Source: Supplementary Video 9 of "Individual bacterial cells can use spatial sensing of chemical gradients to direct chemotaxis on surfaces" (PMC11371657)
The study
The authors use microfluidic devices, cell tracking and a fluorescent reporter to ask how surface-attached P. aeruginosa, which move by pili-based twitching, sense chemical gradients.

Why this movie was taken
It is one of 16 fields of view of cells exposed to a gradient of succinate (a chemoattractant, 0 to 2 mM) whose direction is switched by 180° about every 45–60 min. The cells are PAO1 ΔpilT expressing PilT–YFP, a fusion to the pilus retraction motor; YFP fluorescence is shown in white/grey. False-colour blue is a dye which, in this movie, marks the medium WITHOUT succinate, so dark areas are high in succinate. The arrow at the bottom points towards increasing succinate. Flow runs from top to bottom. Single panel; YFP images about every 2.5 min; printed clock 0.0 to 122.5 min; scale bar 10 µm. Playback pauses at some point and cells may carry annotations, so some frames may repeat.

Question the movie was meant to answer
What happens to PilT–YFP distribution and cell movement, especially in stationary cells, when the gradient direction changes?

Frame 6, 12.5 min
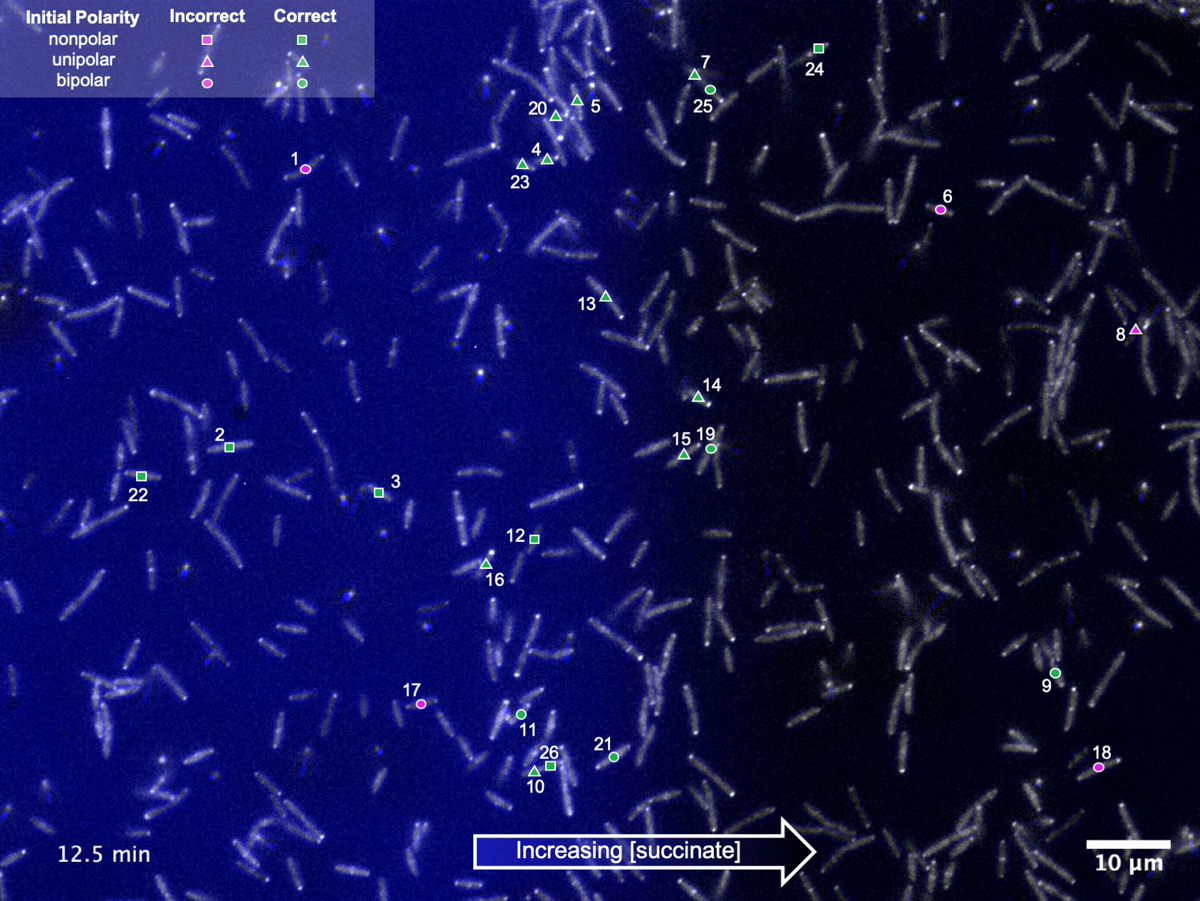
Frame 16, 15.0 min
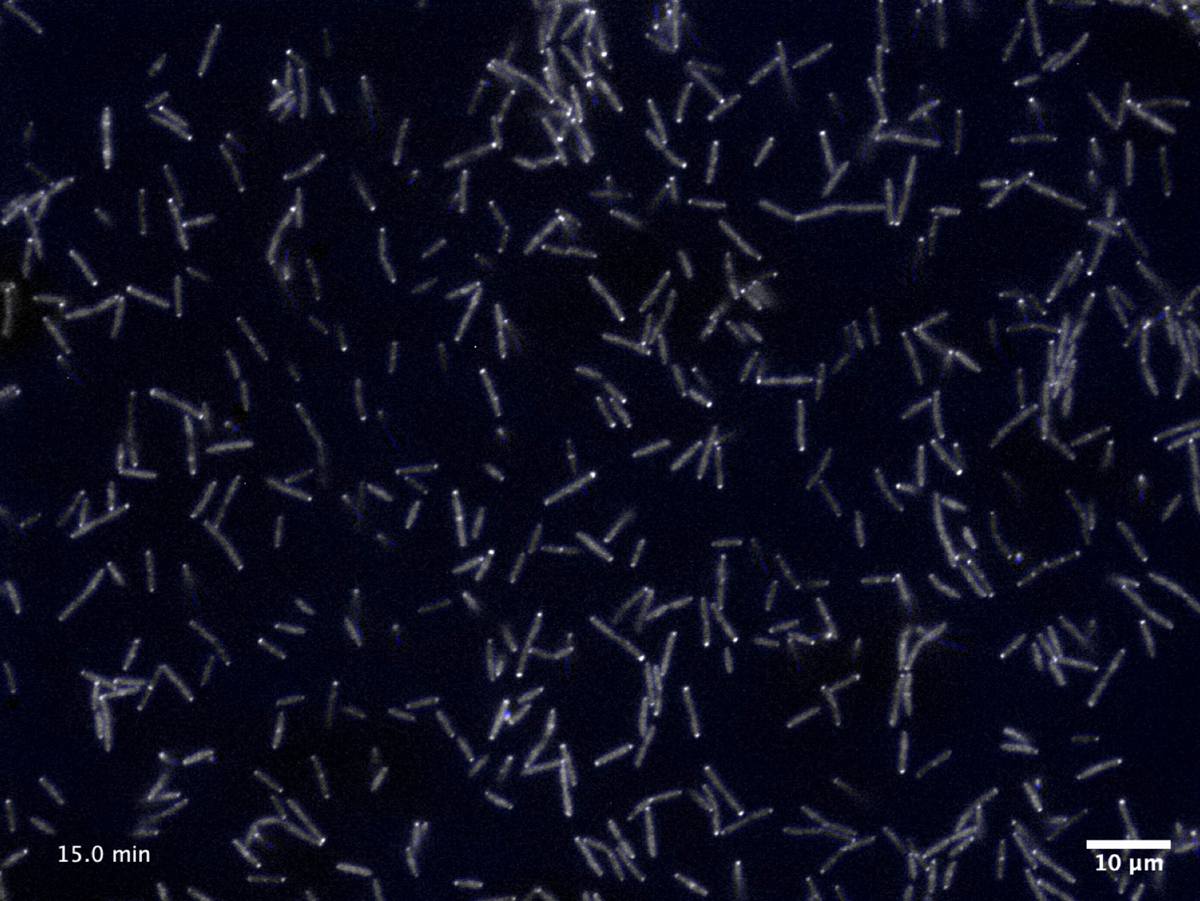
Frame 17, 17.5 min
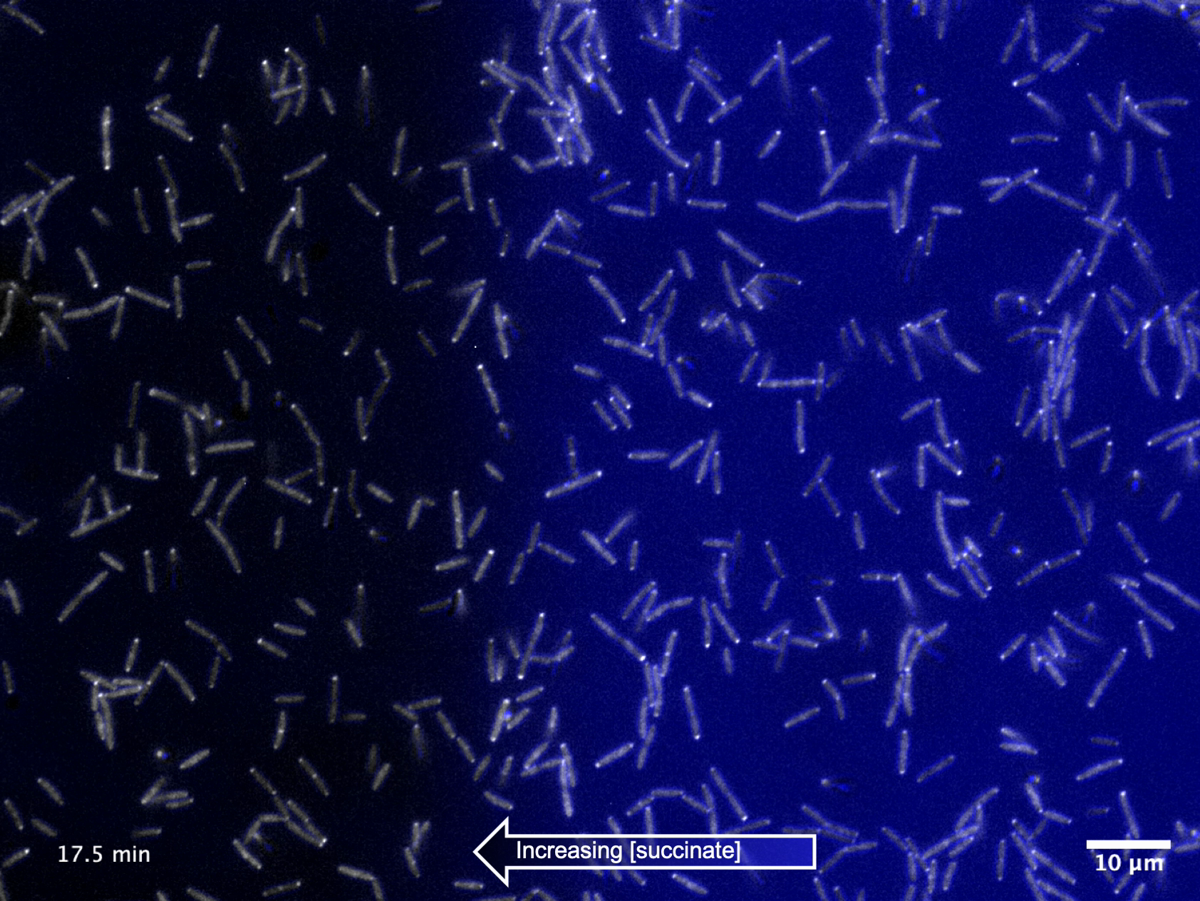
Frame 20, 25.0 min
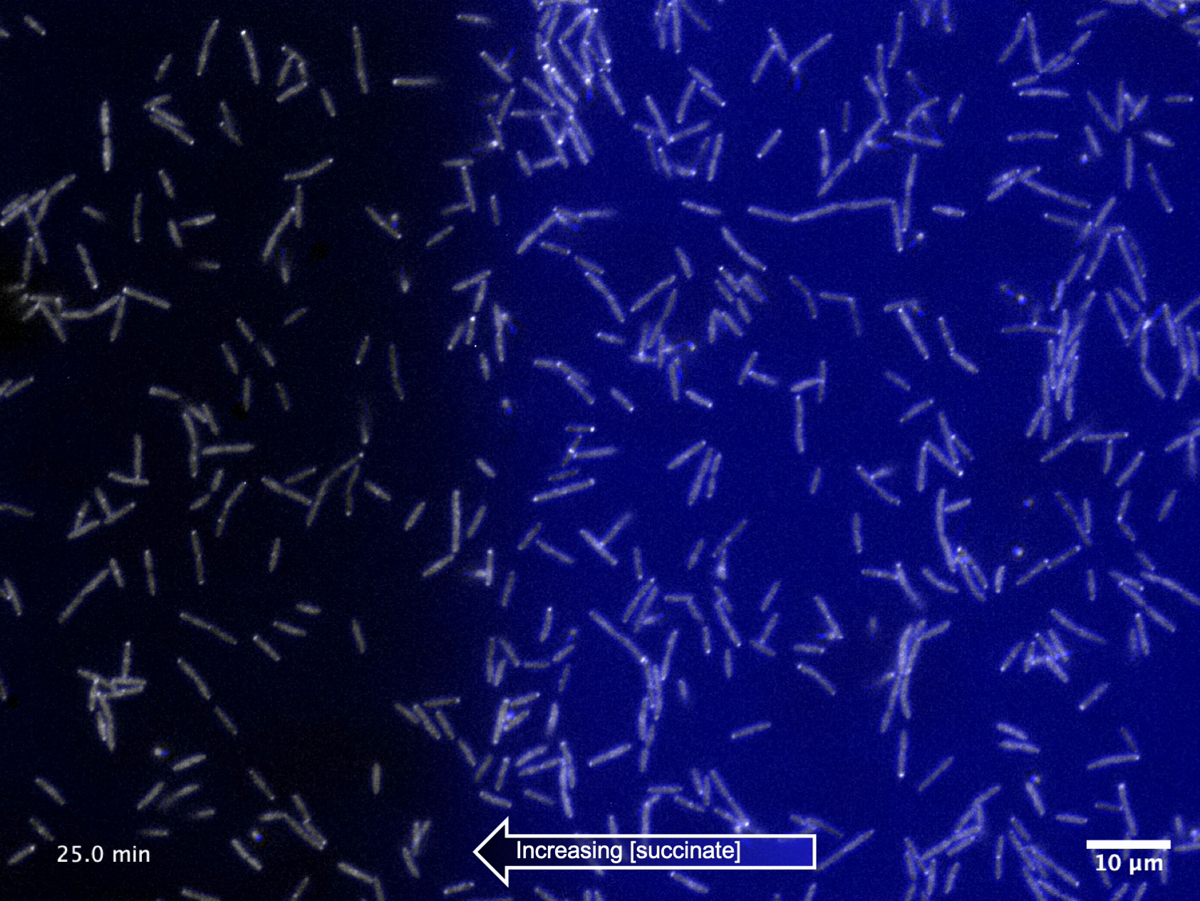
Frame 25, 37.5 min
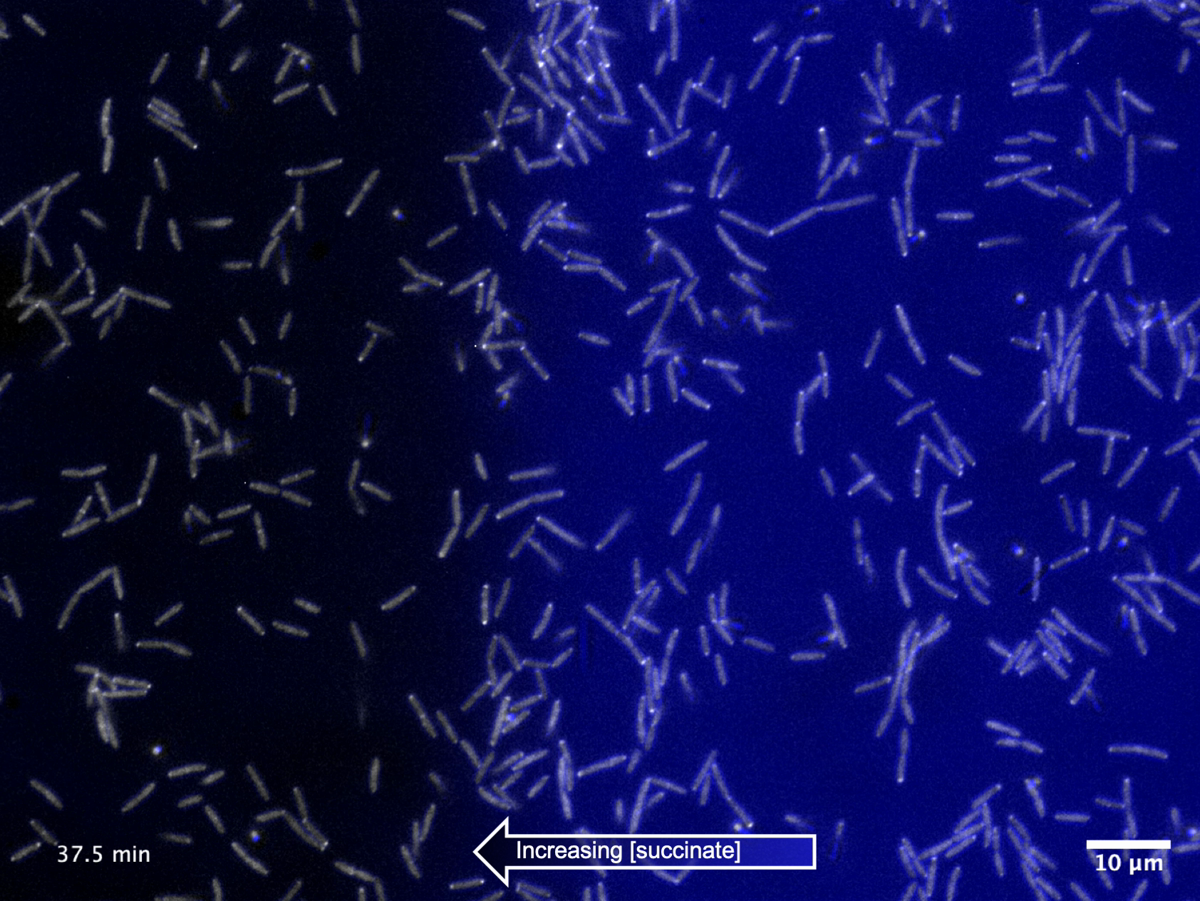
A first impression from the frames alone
All five 'incorrect' cells lie away from the steep gradient zone, where correct and incorrect are evenly split. The markers show 16 annotated cells in a band about 25 µm wide, running from the post-switch transition to just past the pre-switch one. All 16 are 'correct'. The other ten lie outside it, and five of them are incorrect (cells 1, 6, 8, 17 and 18). If the labels score response direction (inference), cells in the steep region choose direction well and distant cells choose at about chance, as expected for spatial sensing limited by gradient steepness. This competes with the notes' idea that bipolar cells are harder to redirect, because four of the five incorrect cells are both bipolar and far from the gradient. I drew the band after seeing the labels, cell 17 lies only just outside it, and the sample is small.

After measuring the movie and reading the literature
Wrong-way cells tend to lie farther out
In one movie all five bacteria that polarised the wrong way lie outside a hand-drawn central strip, but the strip is not the steep part of the new food gradient, and in five other movies 28 of 29 cells outside the same strip still chose correctly, so distance may lower accuracy but not in general to chance.

When the succinate gradient is reversed, some stationary twitching bacteria move the pilus motor PilT to a new pole. The authors marked a cell green if that pole points up the new gradient and magenta if not, as the first reader guessed. The counts are right: 16 correct, none incorrect in a 27 µm band; five of each outside. Allowing for a band drawn after seeing the labels, p rises from 0.004 to 0.047.

The decisive test, slope at each cell, does not support the explanation in this movie: p = 0.12, with or without cell orientation. The band runs from the centre of the new gradient to beyond the old transition. Five of its 16 cells stand where the new slope is at most about a tenth of its peak, while incorrect cell 17 stands 7.9 µm from the centre on 55–69% of peak slope.

Nor are distant cells in general at chance: in five other movies the same rule leaves 28 of 29 correct outside. Pooled over six movies, cells beyond 30 µm are 17 of 21 correct and nearer ones 47 of 49 (p = 0.062). Yet a label shuffle within fields finds the incorrect cells farther out (one-sided p = 0.006), and that speaks for the first reader. It rests on six errors, five from this movie. A fall in accuracy with distance is therefore plausible; chance level and slope as its cause are not shown.

The simplest reading is basal, undirected repolarisation everywhere, which the authors expect, plus directed events near the gradient. Correct events crowd the band (16 of 21, in about 25% of cells), and five incorrect events fit a uniform spread (P = 0.24), a weak test. Video 10 shows no crowding, and the well-directed distant cells elsewhere are unexplained; the dye out there still has small, unreliable slopes. Bipolar polarity fits this field (p = 0.034) but not the 171 events (57/11 bipolar). The sign of the concentration change does not explain it.

The paper sorts events by polarity and by temporal sign, not by position, in Figs 3–5 and Extended Data Figs 1, 8 and 9. It states that response rises with gradient strength, and PMC9734745 shows strong bias where the gradient is steepest. The idea is known; its application to stationary cells is new but thinly evidenced. Supplementary Table 1, the ten unopened fields and unclipped dye images would settle it.

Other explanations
1. Accuracy set by local slope, falling to chance (first reader, strong form), about 12%. For: within 20 µm pooled 36/1, beyond 28/5, p = 0.093; 30 µm cut 47/2 against 17/4, p = 0.062. Against: slope p = 0.12 with or without orientation; cell 17; beyond 30 µm 17 of 21 correct (p = 0.007).
2. Bipolar cells harder to redirect, about 10%. Here bipolar 5/4 against others 16/1 (p = 0.034); outside the band bipolar 1/4, nonpolar 4/0 (p = 0.048). Against: bipolar inside the band 4/0; all 171 events 57/11 bipolar, 45/8 nonpolar, 44/4 unipolar. Position and polarity are confounded in this field.
3. Sign of the temporal change (decrease 100/10, increase 39/12 in Extended Data Fig. 8). Not the cause here: 11/2 left and 10/3 right of the profile crossing.
4. Fronts sweeping past during the switch: frame 16 has no dye anywhere, frame 17 a transition at 510 px. Could cue or mislead distant cells; not testable at 2.5 min.
5. Longer watching after the switch (about 107 min here, about 25 min elsewhere) adding random events. By eye most of the five errors show within 20–30 min, cell 1 later; only partly excluded, and event times were not scored.
6. Manual, apparently unblinded scoring (no blinding mentioned in passages read): could inflate 'correct' far out.

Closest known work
Nearest, opened: PMC11371657 (source): same events; strength dependence stated for twitching, not tested for stationary repolarisation. PMC9734745 (opened, passages): twitching bias is strong near the centreline where the antibiotic gradient is steepest; same spatial idea, moving cells, other attractant. PMC12632253 (review, opened, passages): links spatial sensing to steep gradients, no accuracy-against-slope data seen. Not opened, abstracts only: PMC12088397, PMC5085096, PMC7066204 (eukaryotic gradient sensing). Oliveira et al. (ref. 33) was not found in the search. Left as new: only the position of right and wrong events among stationary cells, from six errors in six fields.

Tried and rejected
Slope, slope times orientation, and rank distance in this movie (p = 0.07–0.12). Distance to x = 600 px gives p = 0.008 but that reference was picked after the labels. Temporal sign: no effect here. Polarity: suggestive here, against Fig. 4e. Frames 6–15 are a pause on one image and not used as data. Tilted interface: new centre varies only 483–489 px top to bottom. Pooled distance cuts of 10–30 µm: p = 1.0, 0.22, 0.093, 0.20, 0.062.

